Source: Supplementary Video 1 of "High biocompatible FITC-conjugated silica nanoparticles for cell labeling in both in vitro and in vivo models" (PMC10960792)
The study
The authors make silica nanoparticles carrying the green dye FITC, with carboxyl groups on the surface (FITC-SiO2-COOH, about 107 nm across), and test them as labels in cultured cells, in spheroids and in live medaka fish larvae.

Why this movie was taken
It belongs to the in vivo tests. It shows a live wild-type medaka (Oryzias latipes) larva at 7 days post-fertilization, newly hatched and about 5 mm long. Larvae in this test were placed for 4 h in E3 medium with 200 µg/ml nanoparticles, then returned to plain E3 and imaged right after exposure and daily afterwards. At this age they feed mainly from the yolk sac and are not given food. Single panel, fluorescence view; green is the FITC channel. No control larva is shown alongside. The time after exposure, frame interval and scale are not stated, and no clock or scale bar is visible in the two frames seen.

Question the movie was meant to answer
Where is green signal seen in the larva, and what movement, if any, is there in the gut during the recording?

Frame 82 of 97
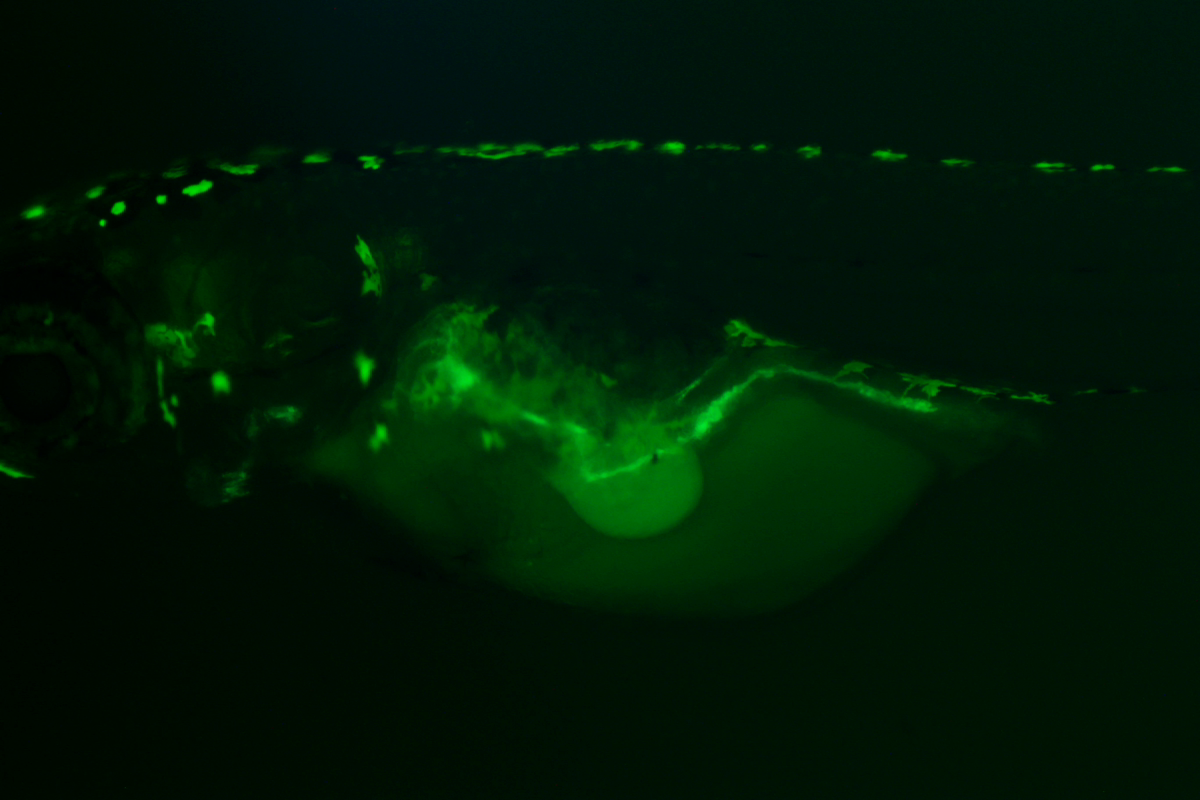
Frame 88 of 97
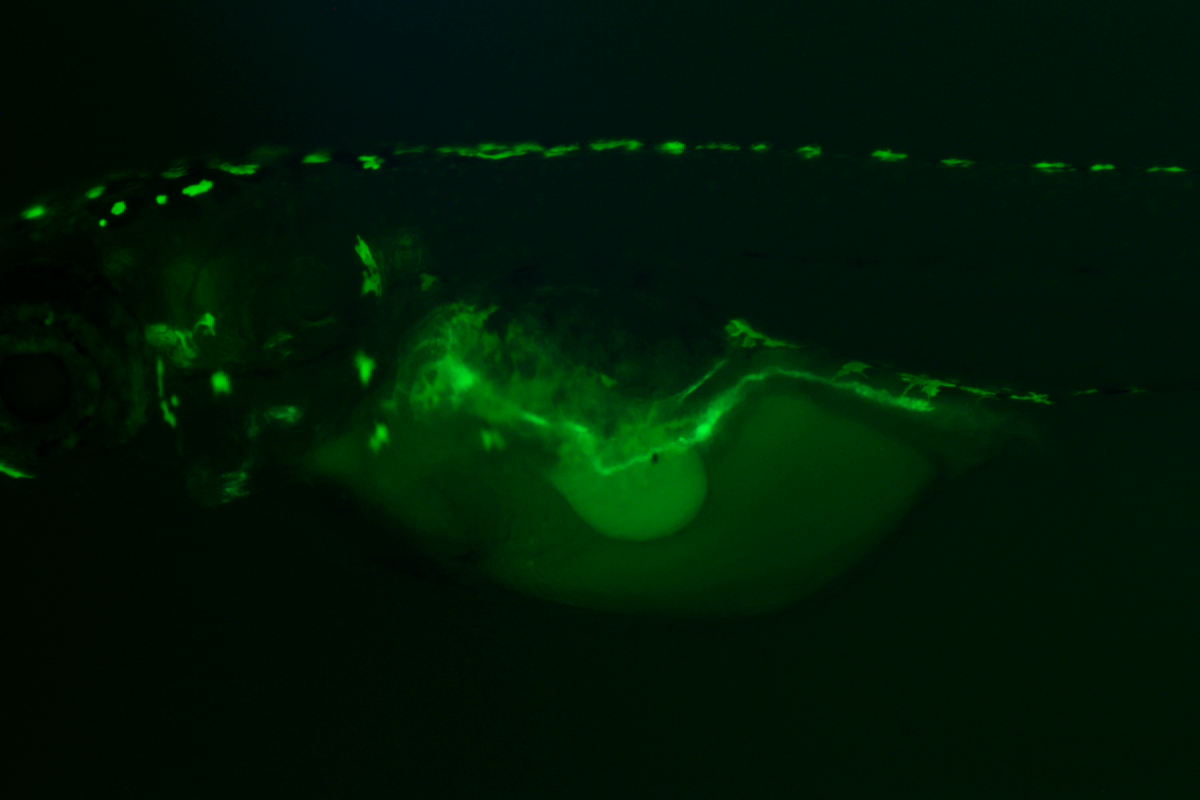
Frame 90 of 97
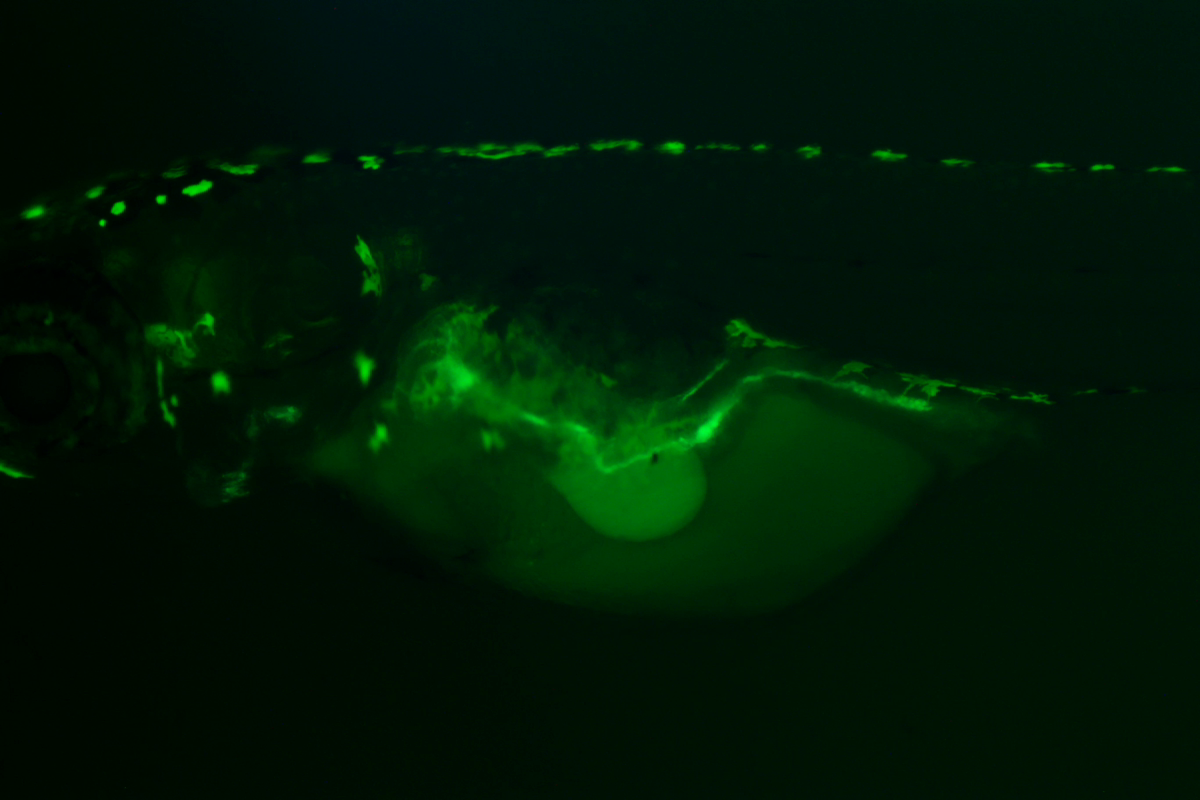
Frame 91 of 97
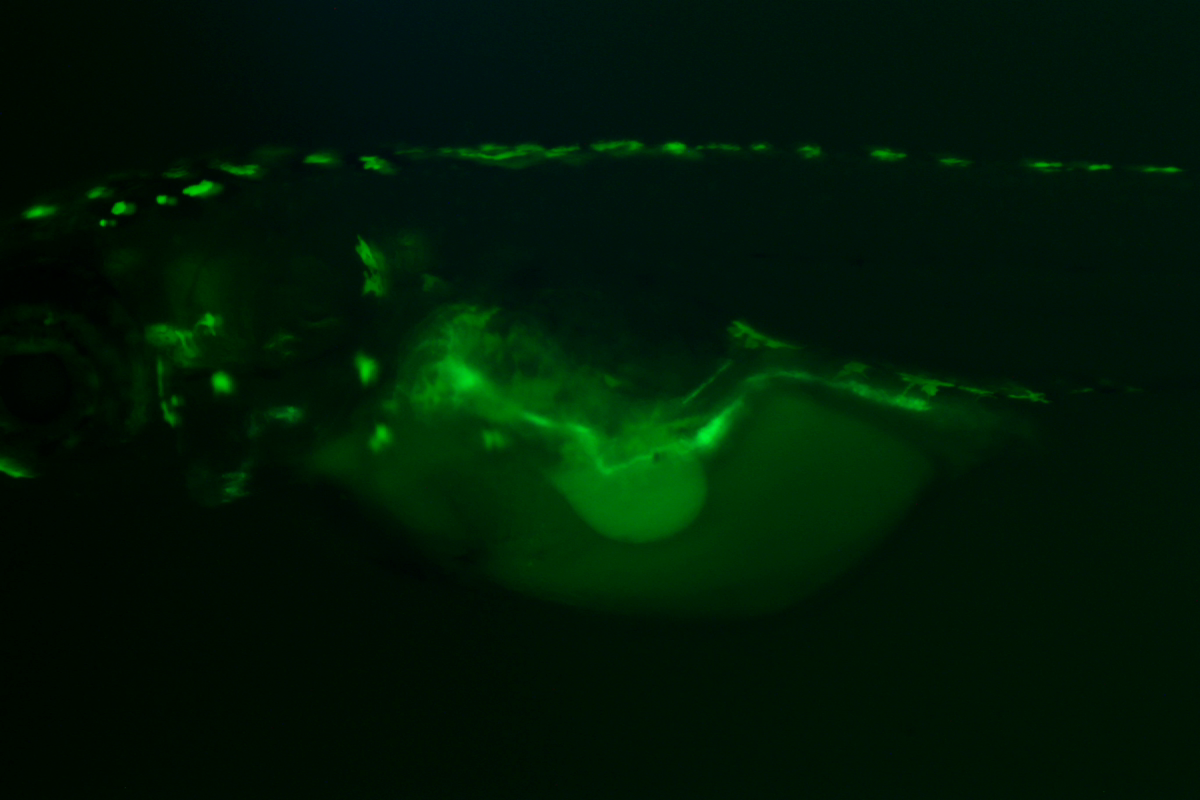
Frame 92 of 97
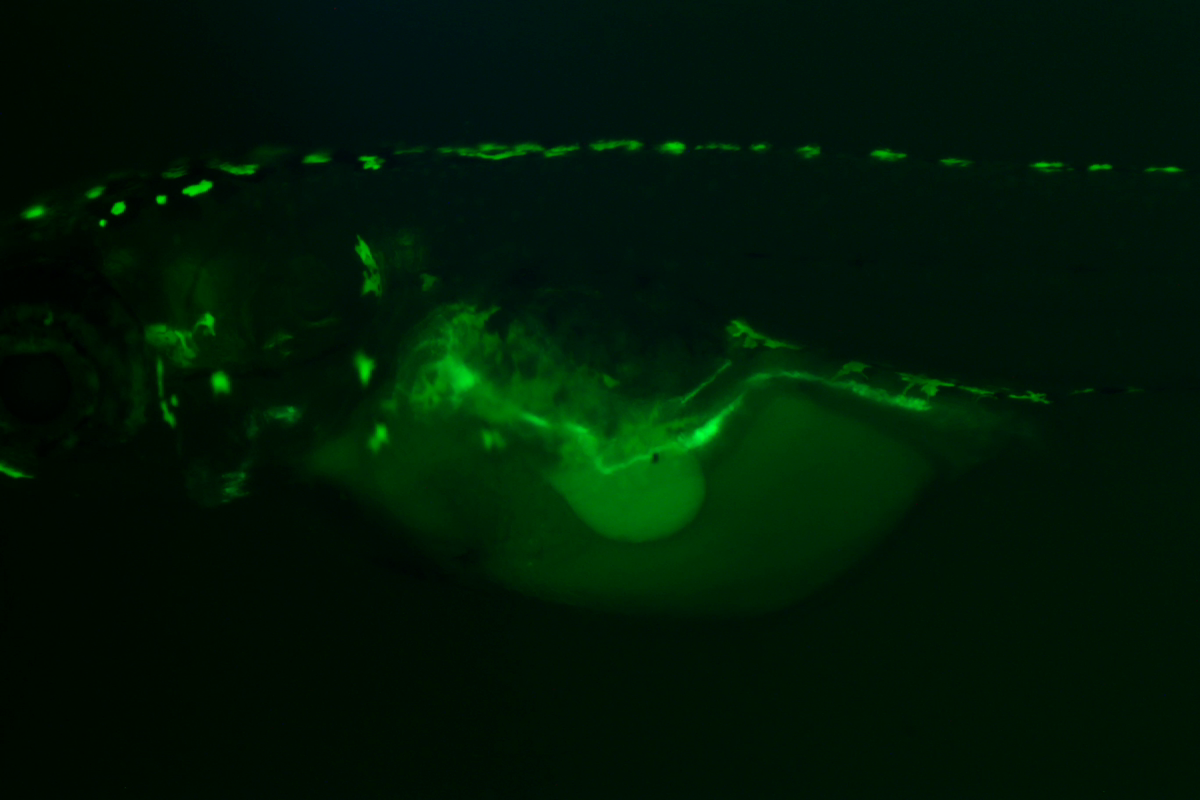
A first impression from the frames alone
Two kinds of gut movement leave the same region in opposite directions, so the bend may be a motility boundary. Seen: the two earlier dips (about 17-25 and 47-53) start at the bend and move along the strand toward the vent. From about 86 to 92 the label dims just below the bend and concentrates low on the climb, then spreads briefly headward. The resting shape at 82 resembles frame 1, so the late behaviour is a change of mode. Established: in larval zebrafish, waves can run headward in the anterior intestine and tailward behind it. Inference: the bend or upper climb could be a similar functional boundary in a medaka larva that has no stomach and has not fed. Only one headward episode is seen, with no complete headward wave.

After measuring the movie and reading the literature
Fish gut shifts contents both ways; boundary unproven
In one newly hatched medaka larva the glowing gut contents near a bend shifted toward the tail in two events and toward the head in one, but the movements do not show that the bend divides the gut into two zones.

What could not be tested comes first. There is one 7-day larva, no clock, one focal plane and no muscle or nerve signal. Contraction, its control and flow inside the lumen are inferred; only shape, position and brightness are seen.

The movements are real. In two of three events label on the climb shifted tailward, and in one, frames 82-92, it shifted headward. Head and back pigment hardly moved. The late event took 48% from the upper climb and returned only two-thirds of that loss to the lower climb. In the second event the gain was three times the loss. Change of depth or inflow must contribute, so these are not clean transfers of contents.

Does the bend divide the gut? The evidence is mixed and does not establish it. For the reader: the first two events start near the bend or upper climb under nearly all of 36 settings each, and the late event loses label in that same stretch. Against: the late event's dip starts lower, though loosely placed, and spreads tailward, not headward. The yolk edge, which does not depend on label, shows the same order on the upper climb. In the first two events the climb on the head side itself moved tailward, and the second event's dip passed the apex, though it faded soon after. The first event starts almost at the apex and was blurred by a twitch, so it cannot test crossing. A single headward event is too little to define a zone.

A pattern in all three events is convergence: gut on either side moves toward a common point, tailward of the bend in two and near the oil droplet in one. In the first two, the strand toward the vent initially moved headward, which does not fit simple tailward propulsion from the bend. The climb was also creeping headward before the late event, so a sudden change of mode is not supported.

The most likely account is ordinary early gut motility: local contraction or drawing-in, then recoil. Rotation or depth change remains possible, since a neighbouring pigment strand moved 10 px, although it had not moved when the label first shifted.

The older larva's movie shows small pulses on the climb and perhaps one faint tailward drift, but no headward packing. The paper mentions only 'minimal intestinal motility'; Fig 7 and the supplement plot no movement. Two-way contractions at 7 days are published for zebrafish (PMC11611181; PMC8821699). What is left is a small example in one medaka larva.

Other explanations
1. Motility boundary at the bend or upper climb: about 13%. For: 2 of 3 starts lie there, and event 3's label loss and headward flow also centre at s154-205. Against: the head-side climb itself moved tailward (+8 to +9 px at s130-155) in events 1 and 2; event 2 crosses the apex; event 3's dip spreads tailward; vent-side strand moved headward early in events 1 and 2. One headward event cannot establish a zone.
2. Bunching or shortening of gut length without ring contraction: about 15% as main cause. For: convergence in 3 of 3 events. Against: neighbouring segments change width in opposite senses, s154 14.5 to 8.0 px and s106 9.7 to 15.0 px, though width partly merges two bright bands.
3. Passive movement, rotation or depth change: about 15% as main cause (these overlap). For: adjacent pigment strand shifts 10 px by frame 92 (6.75 px by frame 20), label sums change by 9%, twitch at 91. Against: strand still at 0.0 px at frame 86 and 0.4 px at 88 when label had begun to move; head and back still.
4. Focus drift, bleaching or codec: about 2%; events are local and exceed quiet transverse changes.

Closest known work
Nearest, PMC11611181 (opened, passages): 7 dpf zebrafish, retrograde and anterograde contractions in the anterior intestine, only anterograde in the mid-intestine. Same: both directions, similar age, regional difference. Differs: zebrafish, fasted after feeding, many measured waves.
PMC8821699 (opened, passages): zebrafish calcium waves start on the oral side of a bolus and descend or ascend; peristaltic-reflex-like movement also at 7 dpf unfed. Differs: muscle reporter, zebrafish.
PMC6357389 (opened, passages): cites a two-way to one-way propulsion change at the bulb/upper-intestine transition. Zebrafish beads.
PMC11602112 (opened, passages): contraction frequencies only.
PMC1665399 (not opened, abstract): nanoparticle distribution in medaka.
Left as new: to-and-fro label shifts in one unfed medaka larva. No medaka larval motility paper was seen in two medaka searches, which is not proof of absence.

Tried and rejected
Fixed-centreline brightness map: ambiguous because the gut moves sideways. TV-L1 flow gave no output; ILK flow used. Yolk-edge tracking is unusable at x720-730 and cannot see event 3's lowest start. Frames 9, 17, 22 and 91 were interpolated for front timing. Withdrawn from my first report: that events 1 and 2 cross the bend 'without stopping', that event 3 'redistributes a similar amount', that start sites are cleanly scattered, and that movie 2 shows no event.

